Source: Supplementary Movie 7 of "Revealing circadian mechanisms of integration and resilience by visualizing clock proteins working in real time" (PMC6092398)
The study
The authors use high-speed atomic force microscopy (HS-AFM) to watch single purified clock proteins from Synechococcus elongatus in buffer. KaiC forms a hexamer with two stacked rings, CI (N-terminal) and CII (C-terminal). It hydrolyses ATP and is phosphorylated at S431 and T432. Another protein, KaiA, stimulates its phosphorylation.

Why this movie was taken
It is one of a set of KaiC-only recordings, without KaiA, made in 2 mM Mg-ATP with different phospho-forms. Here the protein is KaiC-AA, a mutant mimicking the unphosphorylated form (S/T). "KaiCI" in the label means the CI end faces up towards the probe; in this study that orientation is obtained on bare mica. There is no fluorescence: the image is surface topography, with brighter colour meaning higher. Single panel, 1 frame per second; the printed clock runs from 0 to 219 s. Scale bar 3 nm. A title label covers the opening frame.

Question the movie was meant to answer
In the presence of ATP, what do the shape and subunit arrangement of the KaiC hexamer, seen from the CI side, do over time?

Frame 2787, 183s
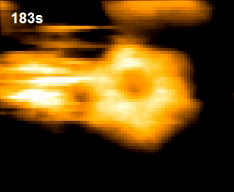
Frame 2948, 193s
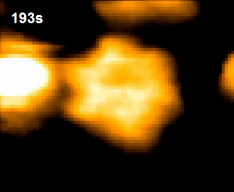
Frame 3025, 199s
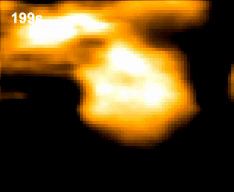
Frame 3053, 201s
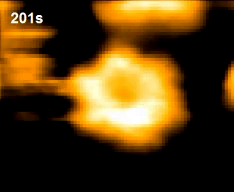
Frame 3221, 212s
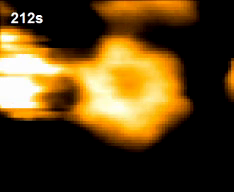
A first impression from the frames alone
The pore shifts off-centre before the high wedge appears on the ring, then recovers within about one second. Seen: at 193 s the central depression is already shallow and displaced toward the upper particle, while the loose mass stands compact beside the ring. The tall wedge, with a streak tapering past the rim, first appears at 194 s. At 199 s the pore is nearly filled by high patches. At 201 s a broad, centred pore is back. Inference: a protein landing at 194 s explains the wedge but not easily the earlier shift, so a reversible group rearrangement of CI domains, perhaps followed by a stray protein, is worth testing. Established: slow bulk CI ATPase makes a hydrolysis step in these few seconds unlikely. A thin layer of loose protein already over the ring at 193 s remains a serious alternative.

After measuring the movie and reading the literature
Clock ring's central hole half-covered for seven seconds
In one clock-protein ring, half of the central hole rose to rim height for about seven seconds and then reopened, most likely because loose material sat on it, although a brief lean of part of the ring is not excluded.

The deciding tests, retrace images and calibrated heights, are not available, so the cause of this event is untested. What can be settled is whether it happened, and it did: once, in one KaiC-AA hexamer.

KaiC is a six-membered ring with a central mouth. For roughly the first 110 s this ring, seen from its CI end, keeps a steady central pore. From about 120 s, when the adjacent mass becomes streaky, the ring images brighter and its pore sits about 0.6 nm off. Against that disturbed baseline the visible pore lies 1.42±0.16 nm toward the upper particle at 193-198 s, against 0.57±0.27 in neighbouring images, and is restored between 200 and 201 s. Raw-coordinate positions agree.

What changes is less a moving hole than a hole half covered. The lower half of the old pore rises from 0.77 to 1.04 of ring height while the outer edge hardly moves. The state is continuous from 193 to about 199 s, and the 194 s wedge is its brightest image. The 'shift before wedge' claim rests on one or two images, and the 193 s image is the most scan-line-banded of the six (22.8 against 1.7-7.2).

I infer loose or tip-borne material over the pore (about 50%). Against this, nothing is seen arriving, the neighbour's brightness does not predict the filling (r = 0.04), and the outer rim dips slightly, which covering would not cause. Scan error alone is about 20%; the event mean is no more banded than adjacent images (4.51 against 6.89). A genuine lean of half the CI ring is about 25%.

The other movies narrow the claim. Pore halves above rim height for three or more consecutive images occur in 2 of 4: partly phosphorylated WT (Movie 9) and DE (Movie 11), both with material touching the ring. They are absent from an isolated KaiC-AA hexamer (0 of 157 images, 31 s) and a short WT movie (0 of 21). So nothing here is specific to the unphosphorylated form. The DE ring's bright half lasted from about 53 to 76 s and then reverted; this is the strongest evidence for a real lean, but also comes from one molecule among loose material.

The source paper reports no distortions, and neither Fig. 1, Fig. 2 nor Supplementary Fig. 2 shows this state in KaiC-AA. The nearest opened work, on ClpB, established reversible ring distortion with many molecules and ATP controls. For KaiC, only the possibility is new.

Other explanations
1. Reversible lean, tilt or inward rearrangement of the CI half (about 25%). FOR: crest moves inward from about +1.8 to +0.6 nm and the outer rim dips; Movie 11 (DE) shows a half-ring bright state with an off-centre shallow pore, half-ring asymmetry runs of 24 and 20 images, back to a ring by 90 s. AGAINST: the isolated AA ring shows only brief asymmetry, no run of 3 images (its movie lasts only 31 s); pore floor above the rim does not fit a rigid whole-ring tilt; one AA event. It is not AA-specific on these counts.
2. Scan, feedback or tip artefact alone (about 20%). FOR: late residuals are row-banded (row/column variance 4.35), the onset image strongly so (22.8), and the wedge tapers along the fast axis. AGAINST: the event mean (4.51) is no more banded than adjacent images (median 6.89), and the patch stays in place for several images.
3. Drift or misregistration: not the main cause, because raw-coordinate pore position and floor height both change.
4. Splice or duplicated frames: not supported; images change about once per printed second.
5. CI hydrolysis step: untested; about 90 ATP per hexamer per day makes one in a chosen 7 s window improbable (inference).
Remaining about 5%: something else.

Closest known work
Nearest opened: PMC5984625 (ClpB HS-AFM). Same: hexameric ATPase ring seen by HS-AFM switching reversibly between round and distorted forms. Differs: another protein, many molecules, ATP dependence and mutants, height variation measured in nm. Left as new: only the possibility of such a distortion on the KaiC CI face, which is unproven here.
PMC6092398 (source, opened): same movie; states no distortions seen; event not mentioned.
PMC10516925 (KaiC cryo-EM, opened by keyword): two CII A-loop states per subunit with neighbour coupling; CI found only pre-hydrolysis. Not a CI shape change in time.
PMC11957059 (KaiC-CI shuffling, opened by keyword): CI hexamers inferred to split into two oligomers after hydrolysis, from chromatography and models.
PMC6769508 (KaiB-KaiC, opened by keyword): no pore result in passages returned.
PMC5995851 (C1 ring fluorescence): title and abstract opening only.

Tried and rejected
First circle-fit alignment misplaced the centre; a second picked wrong coordinates; one run returned nothing; one merged the neighbour into the mask. Their numbers are not used. Final values: outline correlation with a hand-placed pore seed.
My earlier statement that no other movie repeats a sustained event was wrong: the six-direction test found half-filled runs in Movies 9 and 11.
Limits: with a threshold of 3 robust SD above each movie's own median, runs of at least 3 remain in the main movie (5 images at 193 s) and Movie 11 (3-4 images), not in Movies 5, 8 or 9; the Movie 11 runs come from images 166-187 and may include registration trouble, which I did not check by eye. Movie 11's long 53-76 s state is so common that it is not an outlier there. In Movie 8 the pore is readable in 70 of 157 images (20% of those beyond 0.8 nm, longest run 2). Movie 5 checks the pore finder (median shift 0.15 nm, 0 of 21 above 0.8 nm), but half-ring asymmetry above 0.15 does occur there (one run of 5).

